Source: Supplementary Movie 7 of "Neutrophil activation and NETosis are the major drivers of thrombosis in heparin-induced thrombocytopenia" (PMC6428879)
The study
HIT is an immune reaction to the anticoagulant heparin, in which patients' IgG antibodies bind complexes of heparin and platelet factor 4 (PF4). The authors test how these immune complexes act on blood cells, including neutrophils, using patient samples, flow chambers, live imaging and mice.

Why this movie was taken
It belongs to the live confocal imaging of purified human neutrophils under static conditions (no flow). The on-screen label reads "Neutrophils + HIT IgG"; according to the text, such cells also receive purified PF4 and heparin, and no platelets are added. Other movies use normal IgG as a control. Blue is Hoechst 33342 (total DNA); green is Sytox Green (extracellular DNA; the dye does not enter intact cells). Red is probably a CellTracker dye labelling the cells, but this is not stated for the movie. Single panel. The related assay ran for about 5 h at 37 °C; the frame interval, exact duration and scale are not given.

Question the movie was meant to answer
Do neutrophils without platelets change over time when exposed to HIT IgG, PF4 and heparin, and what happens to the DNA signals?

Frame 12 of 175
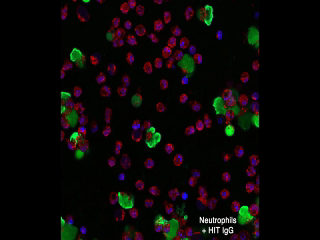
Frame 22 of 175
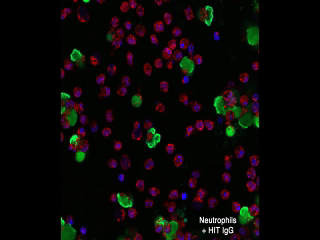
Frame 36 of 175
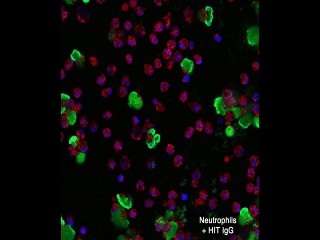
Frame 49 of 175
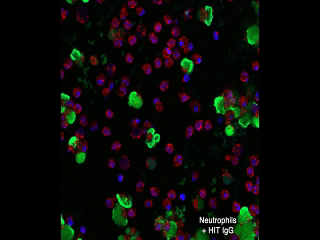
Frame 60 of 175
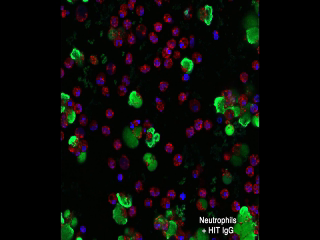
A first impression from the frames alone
Plasma membrane leakage and chromatin escape are two separate steps, and the second is abrupt. Seen: both cells admit Sytox while their DNA stays a confined, rounded body, then between neighbouring images the DNA enlarges and spills around leftover cytoplasm. Established: NETosis is usually described as chromatin swelling behind the membrane, with rupture and release close together. Inference: a second restraint, such as the nuclear lamina, actin cortex or vimentin cage, holds the chromatin after the plasma membrane has become permeable and then fails suddenly. The order is clear in two cells; the cause is not shown.

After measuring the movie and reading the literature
Two neutrophils leaked well before they burst
Two of ten measured bursting neutrophils let a DNA dye trickle in while their DNA was still held inside and then burst between two images; the other eight took up dye and burst in one interval, and what finally gave way was not labelled.

Neutrophils making extracellular traps loosen their chromatin until it fills the cell, and then the cell breaks. The first reader saw two cells that took up the impermeant DNA dye Sytox well before their DNA escaped, and proposed an inner restraint that fails separately. No membrane, actin or lamin label and no z-stack exists, so that cause cannot be tested here.

The order is real, in two cells. The file holds 51 different images, so 'abrupt' means one interval, perhaps 6 min. Cell A creeps from 81 to 120 pixels by frame 22 and is 215 in the next image. Cell B first admits dye at frame 36 into a lobed nucleus, spreads to 73 pixels by frame 53, then reaches 110 and 197. Drift is negligible, neighbours are steady, and B's dye lies in its own nuclear lobes.

It is the minority course: 2 of 10 measured bursts. The other 8 were essentially Sytox-negative in one image and burst in the next. Leakage does not fix the outcome either: among six leaky cells (A-F), two burst abruptly, one spread gradually and three stayed confined.

Two-colour measurements suggest, but do not prove, what changed. Before bursting A and B held 0.32 and 0.13 of their later maximum green; at the burst both reached about 0.5 and one image later about 0.8, like the one-step cells. The green/blue ratio jumped in the same interval (3.34 to 5.73; 1.80 to 5.31). So dye was probably limiting, and the simplest reading is that a leaky but continuous cell boundary then tore. Against this, A's core green did not rise at the burst, Sytox may displace Hoechst or bind looser chromatin better, blue rises again later, and cell D filled beyond A's level without releasing. Membrane and actin cortex cannot be told apart. A lamina restraint is less likely for B, whose chromatin had already spread through most of the cell.

The source paper reports bulk DNA release and snapshots only. The nearest paper I opened, Neubert 2018, has swelling against the membrane followed by rupture; what remains is early Sytox entry in two HIT-IgG cells. Thiam 2020, which I recall as describing early permeabilization, could not be opened, so even this may be known. The order was not tracked in another movie.

Incidentally, the Supplementary Fig. 6 'normal IgG 5 h' panel appears by eye to be this HIT movie's first frame; labels should be checked.

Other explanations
1. Separate inner restraint (nuclear envelope/lamina, vimentin) after full membrane opening, about 18%. For: confined smooth DNA in D and F for many images, and D fills to a high level without release. Against: B's DNA had spread from small lobes to most of the cell before the burst, and the ratio jump suggests the membrane was not fully open. Needs lamin label; cannot be run.
2. Actin cortex fails under an already permeable membrane, about 20%. The images cannot separate this from membrane rupture. Needs actin label; cannot be run.
3. Out-of-plane expansion already present, about 5%. Against: neighbours steady, area roughly doubles and stays, green/blue ratio changes. Needs a z-stack; cannot be run.
4. Overlying dead cell, about 1% for B (green appears in its own Hoechst lobes, which turn cyan); less firmly excluded in A, whose onset is before the movie.
5. A and B die by accidental necrosis rather than NETosis: compatible with any of the above and not testable without CitH3. The normal-IgG field also has a death event.

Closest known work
NEAREST OPENED: PMC6138659 (Neubert 2018, passages). Live human neutrophils (PMA, LPS, ionophore): lobed nucleus -> chromatin expands to the membrane -> rounding -> membrane rupture and release; lamin B1 ruptures at the start of expansion. Same: DNA held in the cell, then sudden release, as in the 8 one-step cells. Left as new: HIT complexes as stimulus, and Sytox entry several images before release in 2 cells, which the passages I read do not describe.
PMC9907214 (review, passages): membrane as second barrier, cortex disassembly plus swelling; gasdermin D pores in plasma membrane. PMC8899566 (passages): late actin disassembly suggested to cause membrane rupture. PMC10418979 (keyword passages): staged NETosis; no Sytox timing found. PMC7502743 (passages): nothing on permeability returned. PMC7200749 (search opening only): in neutrophils N-GSDMD does not raise plasma-membrane permeability, which argues against assuming gasdermin pores. PMC10657445 (NINJ1; search opening only): membrane permeabilization in regulated necrosis.
NOT OPENED: Thiam 2020 PNAS, PMC7132277, unavailable. From memory it reports progressive membrane permeabilization before final rupture and DNA release; if so, the order is already known. A lead, not a test.

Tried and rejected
Drift, duplicate frames and focus as causes of the jumps: rejected. Two-step order as the general rule: rejected, 8 of 10 bursts are one-step. Always abrupt: rejected, C is gradual. First event list also flagged the frame-73 brightness change; replaced. Green/blue ratio as a clean test of dye limitation: only suggestive, because the two dyes may compete. The idea that dye level sets the burst: not supported, D exceeds A's pre-burst level without release.

